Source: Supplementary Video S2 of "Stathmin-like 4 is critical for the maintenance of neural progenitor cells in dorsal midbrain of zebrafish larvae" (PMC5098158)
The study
The authors ask what Stathmin-like 4 (Stmn4), a microtubule destabiliser, does in the developing dorsal midbrain of zebrafish embryos, by lowering or raising its level.

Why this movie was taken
It follows single cells in a Tg(HuC:Kaede) embryo injected with plasmids for heat-shock-driven, mosaic expression of CA-Stmn4, a non-phosphorylatable (serine to alanine), constitutively active form. A companion movie shows a control. Red: nuclear H2A-mCherry, made from the same construct as CA-Stmn4, marking expressing cells. Green has two sources: doublecortin-GFP, thread-like, on microtubules and outlining cells; and HuC:Kaede, filling the cytoplasm of cells expressing the neuronal marker elavl3. Single panel, dorsal view, anterior left; dashed lines are the neural tissue boundaries. Arrows and any arrowheads were added by the authors to point out cells. Each frame is a confocal stack of 10 layers, 2.5 µm each, every 6 min, starting after heat shock, around the neural keel stage (about 13 hpf). Printed clock 0 to 2 h. Scale bar 25 µm.

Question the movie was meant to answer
How do the shape, microtubules, division, survival and green signal of labelled cells change over time when CA-Stmn4 is expressed?

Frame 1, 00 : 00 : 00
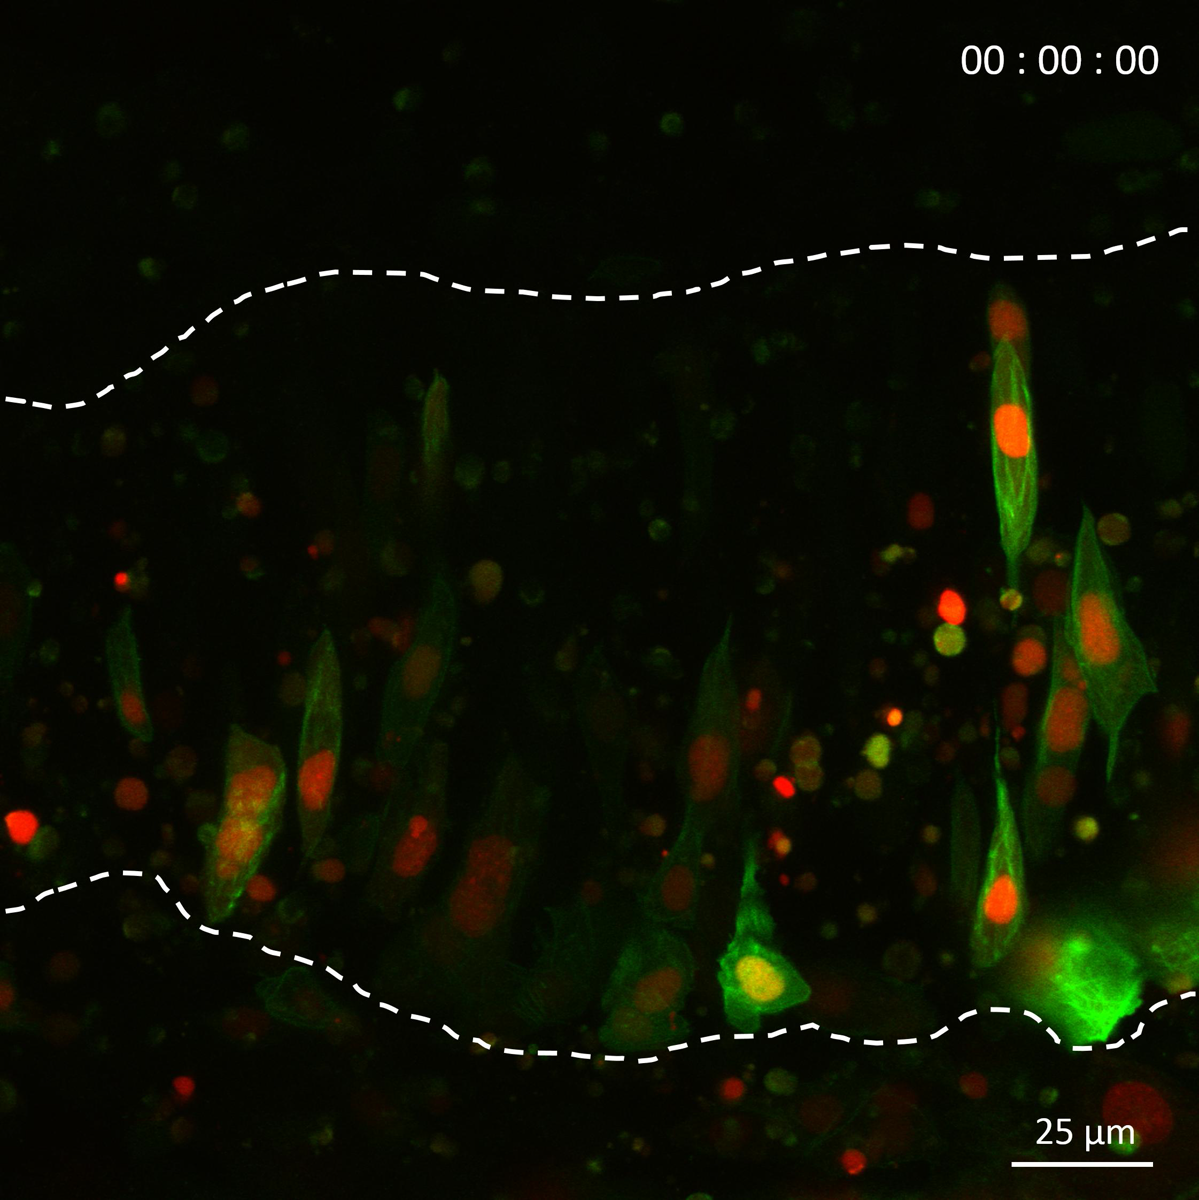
The neural keel of the early midbrain is a solid mass of neural progenitors, each normally elongated between the basal edge (dashed lines) and the midline. Here the tissue is still becoming an epithelium: apical polarity proteins gather at the midline only over the next few hours, and cells can still intercalate and divide across it [PMC3623869]. Microtubules run along these cells, probably supporting their elongated shape and nuclear movement, and must be rebuilt into a spindle for each division. Stathmins bind tubulin and promote microtubule disassembly; phosphorylation weakens that binding, and a non-phosphorylatable stathmin disturbs spindles in cultured cells [PMC4605623]. CA-Stmn4 cannot be silenced this way, so the experiment asks whether progenitors can still keep their shape, divide, survive or stay undifferentiated.

At the start, most H2A-mCherry-positive cells still look like progenitors: slender, tapered and aligned across the keel, with smooth oval interphase nuclei. Doublecortin-GFP threads run lengthwise around the nuclei, so lengthwise arrays persist despite the transgene, whose protein may still be accumulating. I see no clear mitotic figure. One cell at the basal edge differs, with a broad base, a short, ragged process toward the midline and green signal over its nucleus. That could be early HuC:Kaede or simply abundant doublecortin-GFP; brightness alone cannot decide. Small, compact H2A-mCherry bodies among the cells are probably remnants of cells that died before filming, and their cause is unknown.

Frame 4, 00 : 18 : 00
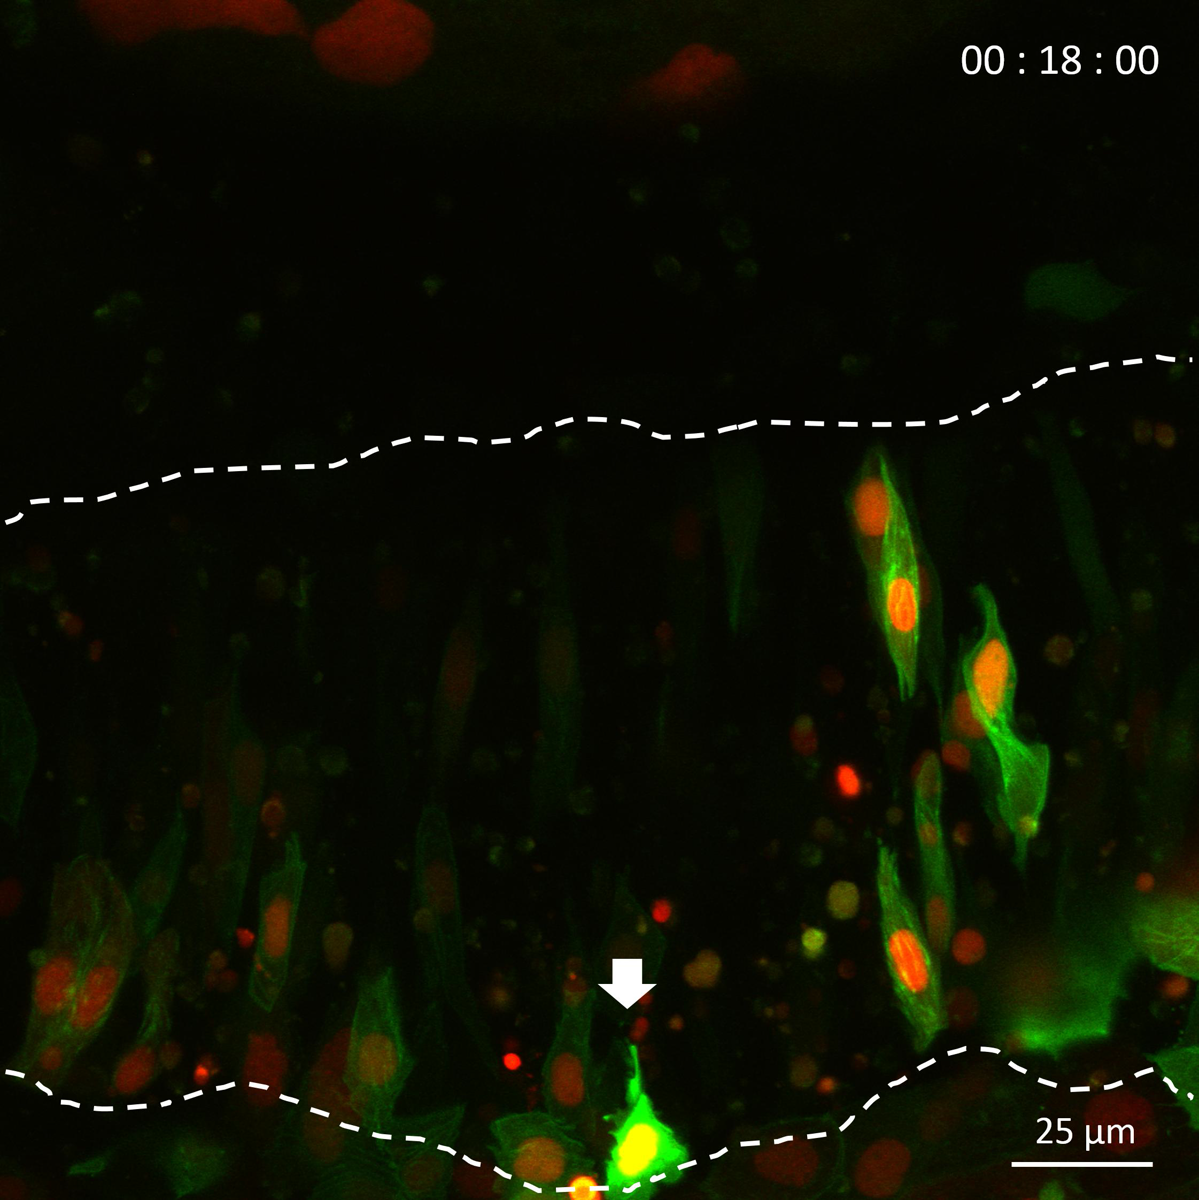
The arrowed basal cell appears to be giving up its progenitor shape. Its process toward the midline becomes beaded and ragged by 6 min, with pieces seemingly separated from the stump, and then remains as a thin spike, its tip about 17 µm from the nucleus against about 25 µm at the start. Excess CA-Stmn4 could destabilise the microtubules supporting the process. Newborn neurons in chick neural tube also withdraw their apical attachment [PMC5653239], and a dying cell could fragment in this way, but this nucleus stays whole. The cell's green signal at least doubles within 6 min, to the limit of the display, and fills cytoplasm and nucleus rather than tracing threads. That distribution is compatible with HuC:Kaede and neuronal differentiation, but the jump is quick for a newly made reporter; more of the cell entering the imaged layers, or freed doublecortin-GFP, could explain part of it.

Nearby progenitors keep lengthwise microtubules, so the transgene has not dismantled every array. One remodels, developing a narrow waist between its nucleus and a broad basal-side lobe. No clear division is visible. A compact body carrying both signals appears beside the arrowed cell by 12 min, possibly a dying cell, though its origin is not visible.

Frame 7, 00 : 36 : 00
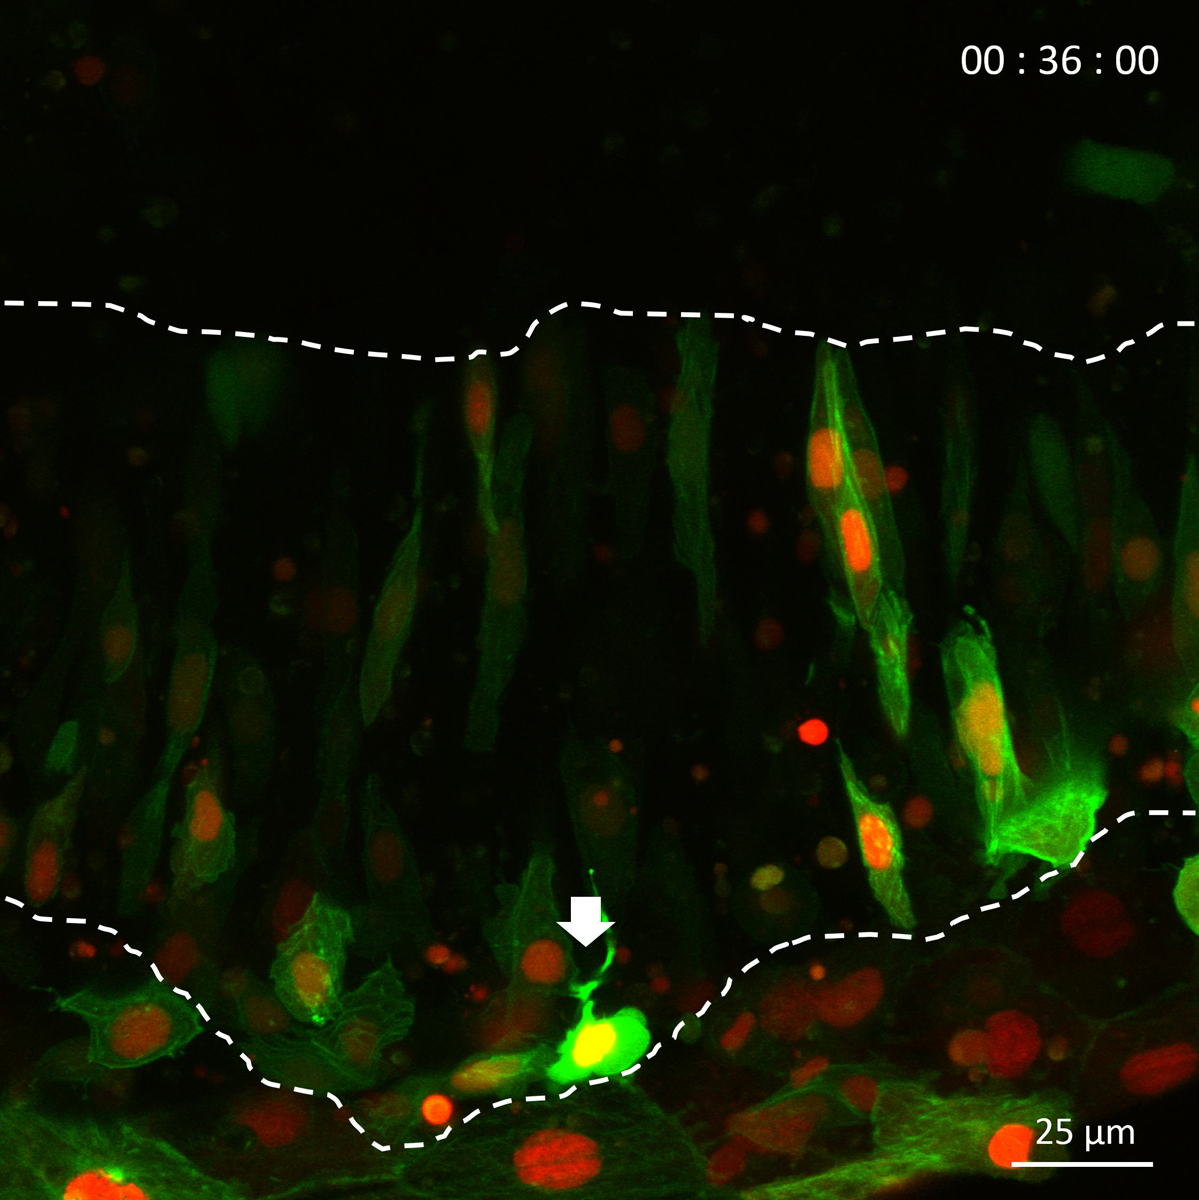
The arrowed cell keeps a rounded body at the basal edge while its process becomes a thin, wavy, beaded strand that branches near the soma and now reaches about 30 µm from the nucleus toward the midline. My earlier reading of simple withdrawal therefore looks too strong. Early neurite-like growth fits the persistently bright, cell-filling green signal, but a drawn-out remnant of the old process remains possible, and tissue drift may reveal more of it. The nucleus stays whole, arguing against overt apoptosis.

The waisted progenitor loses its constriction by 24 min, then its midline-facing end becomes blunt and frayed, although lengthwise microtubules persist. CA-Stmn4 could be weakening its tip, but neighbours remain slender.

A dim H2A-mCherry cell near the boundary divides its chromosomes: they are condensed at 24 min, form two separate bars about 17 µm apart at 30 min, and are still apart at 36 min. At least one expressing cell can therefore enter mitosis and segregate chromatin, so the transgene does not impose an absolute block. The cell probably lies outside the neural tissue, among large flat nuclei, and its faint label may mean a low dose.

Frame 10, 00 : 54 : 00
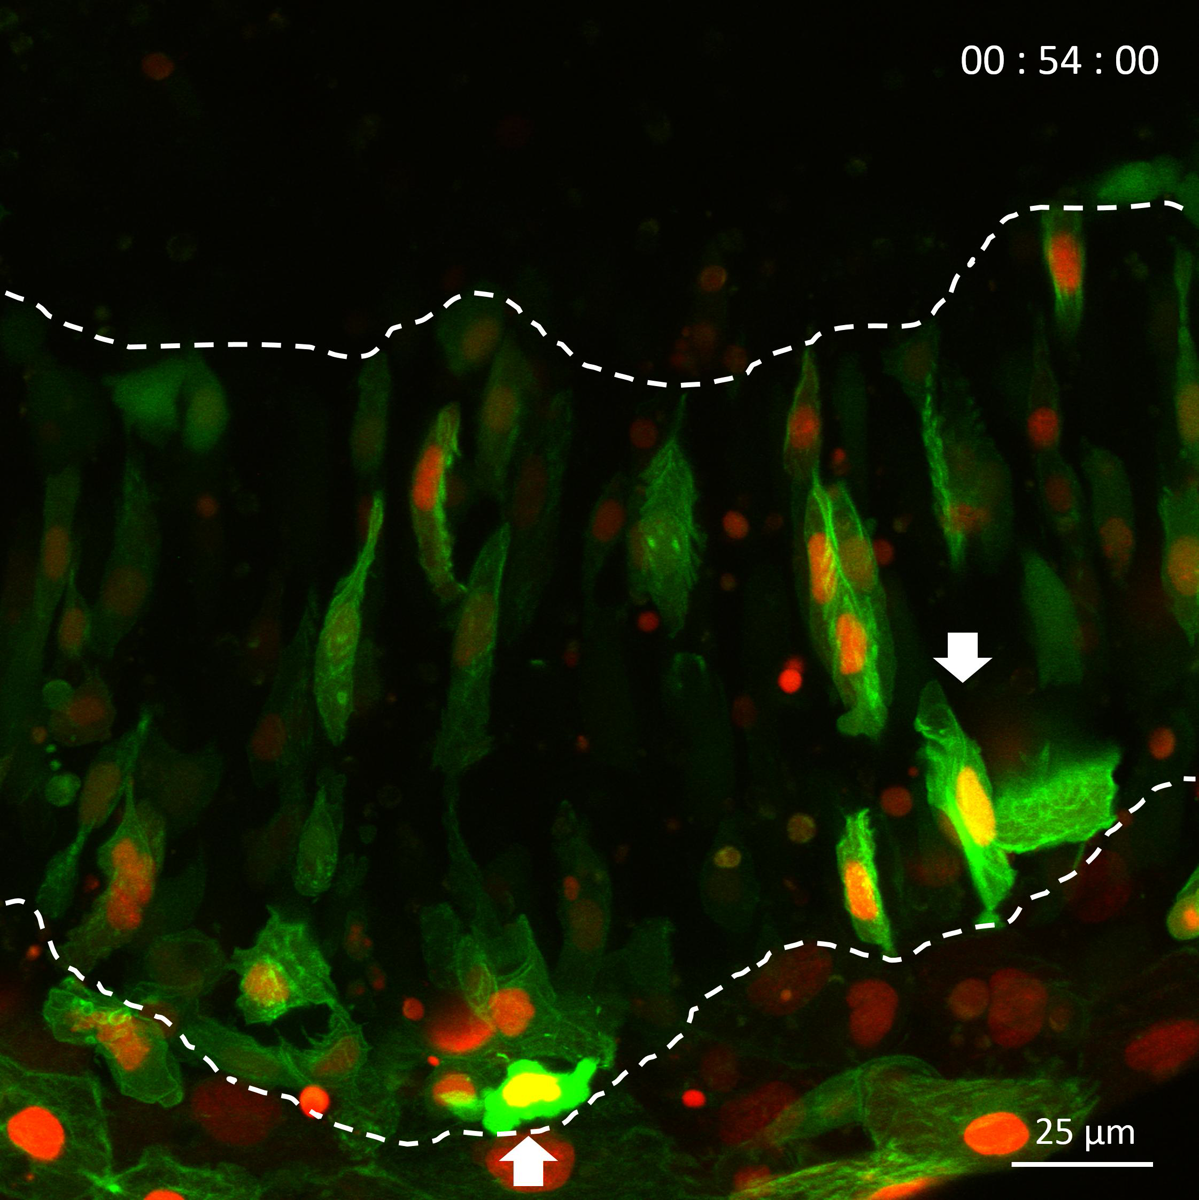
The first arrowed cell has now lost its process toward the midline. The strand breaks into beads by 42 min, only scattered pieces remain at 48 min, and none is clear at 54 min. This favours a fragmenting progenitor process over the neurite growth I suggested earlier. The soma meanwhile stretches along the basal edge with short, knobby protrusions; its nucleus stays whole and its bright, cell-filling green signal persists. Detachment during neuronal differentiation fits, as does CA-Stmn4 destroying the microtubules that support the process.

The newly arrowed cell, the formerly waisted one, moves its nucleus basally, keeps a blunt midline-facing tip and gains green signal over its nucleus. HuC:Kaede may be switching on, although doublecortin-GFP threads remain. Its supposed basal lobe now looks more like part of a neighbour. Another nearby cell also shortens from a taper to a frayed end, so shape loss is spreading among expressing cells.

The dividing cell's two chromatin masses are still apart and less compact at 42 min. At 48 min two intensely labelled, condensed clumps lie close to where they were, with small fragments around them. The daughters may have died soon after division, but drift prevents me from following them, and debris from another cell is equally possible.

In the keel, a dim expresser's chromatin turns granular at 54 min, perhaps the start of mitosis.

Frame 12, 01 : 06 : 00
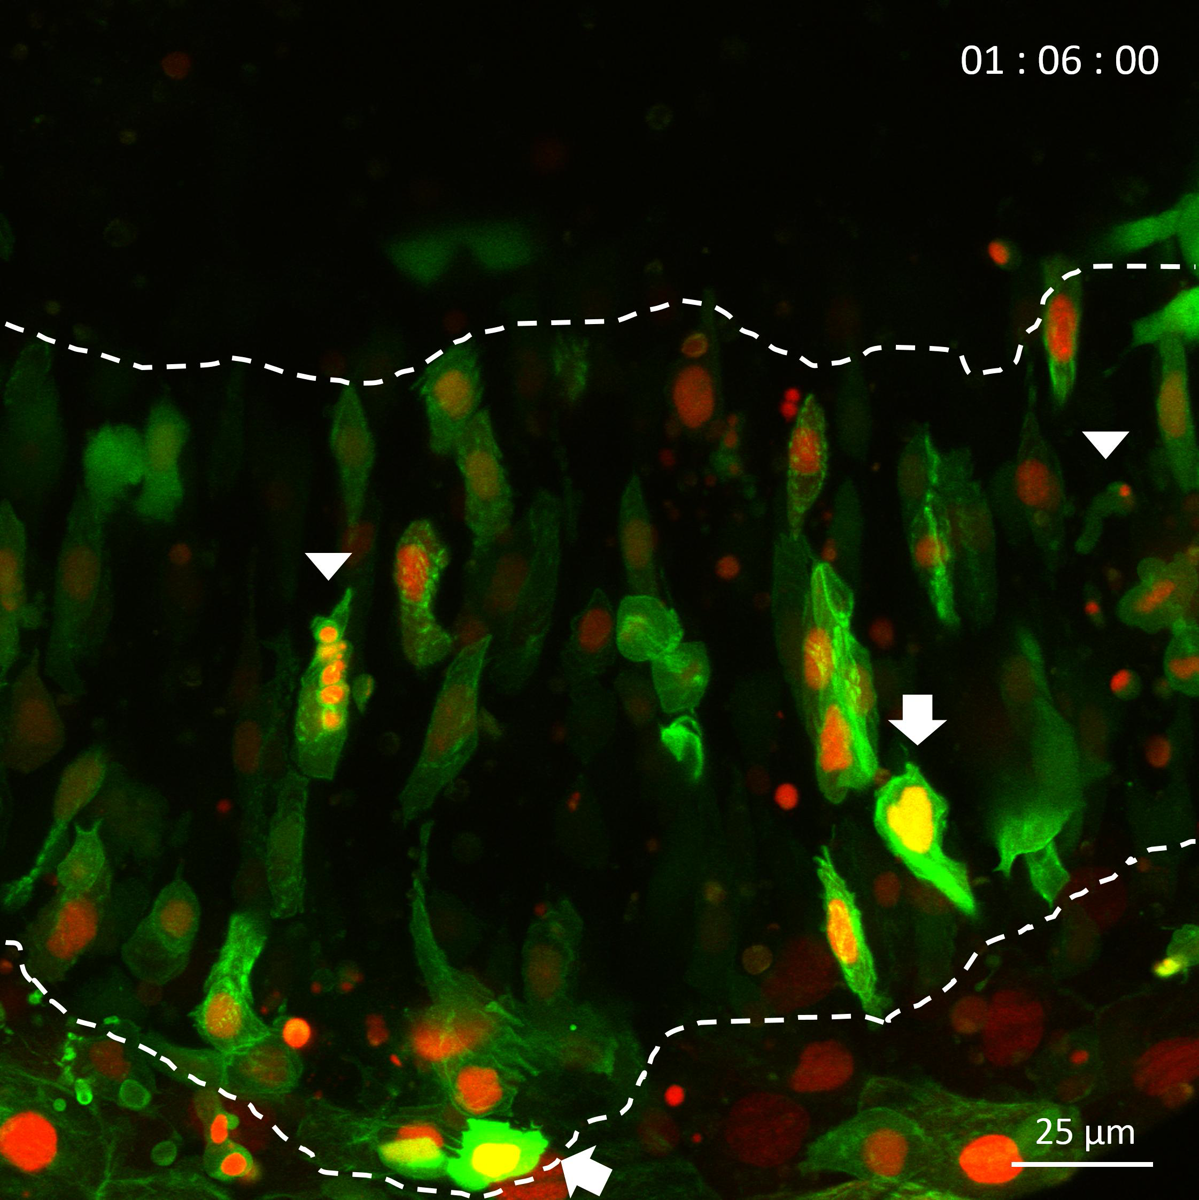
Death and division now occur side by side among expressing cells. The arrowheaded cell in mid-keel was slender at 54 min; by 66 min a row of compact, rounded H2A-mCherry bodies lies within its outline, fitting apoptotic nuclear fragmentation. A bright body appeared beside it at 60 min, so overlying debris from another cell remains possible. At the second arrowhead only a shrivelled fragment with a tiny H2A-mCherry dot remains, and a cell at the basal boundary breaks into vesicles. Unsilenceable Stmn4 could kill cells by crippling microtubules or mitosis, but I did not see these particular cells in mitosis.

The arrowed cells keep whole nuclei. The second rounds up, losing its midline-facing tip while keeping a tapered basal tail, and green signal fills its soma, compatible with HuC:Kaede onset. The first compacts.

Progenitors inside the keel still enter mitosis. The cell whose chromatin was granular at 54 min shows condensed, ragged chromosomes at 60 min, but I cannot find its products at 66 min. Another rounds up with clumped chromatin at 60 min; at 66 min two adjoining, blebbing cells each hold a chromatin bar, probably separating daughters. A dim expresser with two doublecortin-GFP foci, probably spindle poles, is likewise replaced by two rounded cells. Low dose may permit division.

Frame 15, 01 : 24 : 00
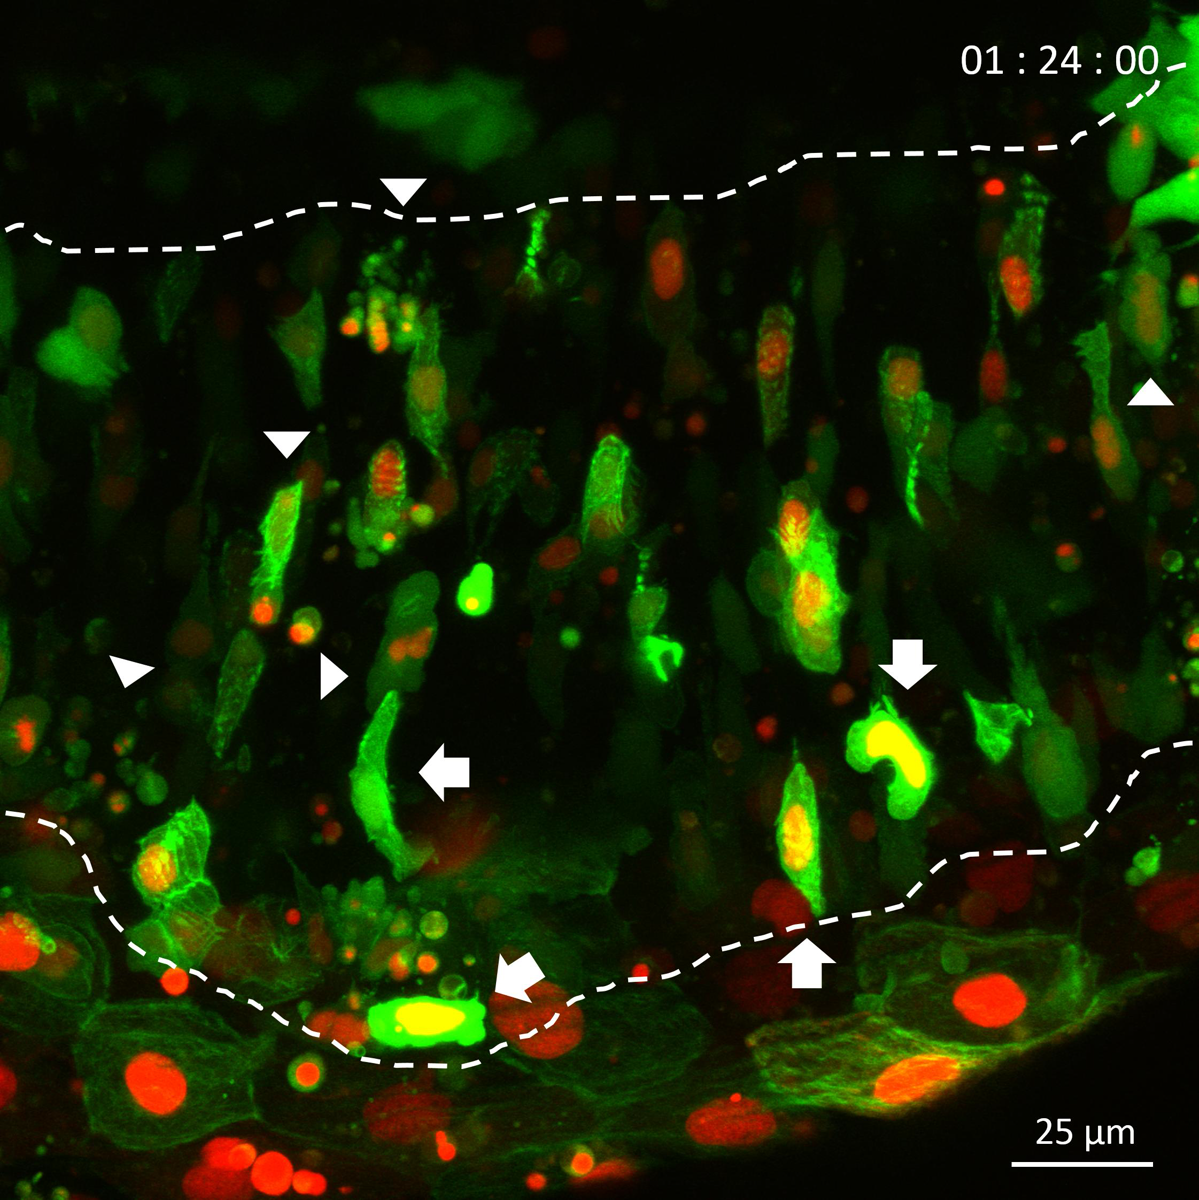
Death spreads, and at least some cells die quickly. Near the upper boundary, a shortened cell with a two-lobed but unfragmented nucleus at 78 min has become a cluster of vesicles with H2A-mCherry fragments at 84 min, which fits apoptosis. Two more clusters appear near the lower basal edge. Another progenitor is slender at 72 min and at 78 min a sphere with grainy chromatin and no clear nuclear outline, as in mitotic rounding. At 84 min it bulges at both ends around a lobed chromatin band: either failed mitosis or apoptotic blebbing. In the first arrowheaded cell, the fragments shift and thin out while an elongated body persists, so my overlying-debris alternative gains weight.

The arrowed cells survive but shorten. The second loses its basal tail and its nucleus bends into a C, perhaps from lost microtubule support or early degeneration; the first smooths along the basal edge. Two newly arrowed cells also show stronger, cell-filling green signal, compatible with HuC:Kaede, although cell compaction could concentrate it.

Of the brighter pair with chromatin bars at 66 min, one member re-elongates around an oval nucleus by 72 min. The dim pair also re-elongates, joined by a thin bridge at 72–78 min, which strengthens the case for division. By 84 min one keeps lengthwise microtubules; its sister shrinks.

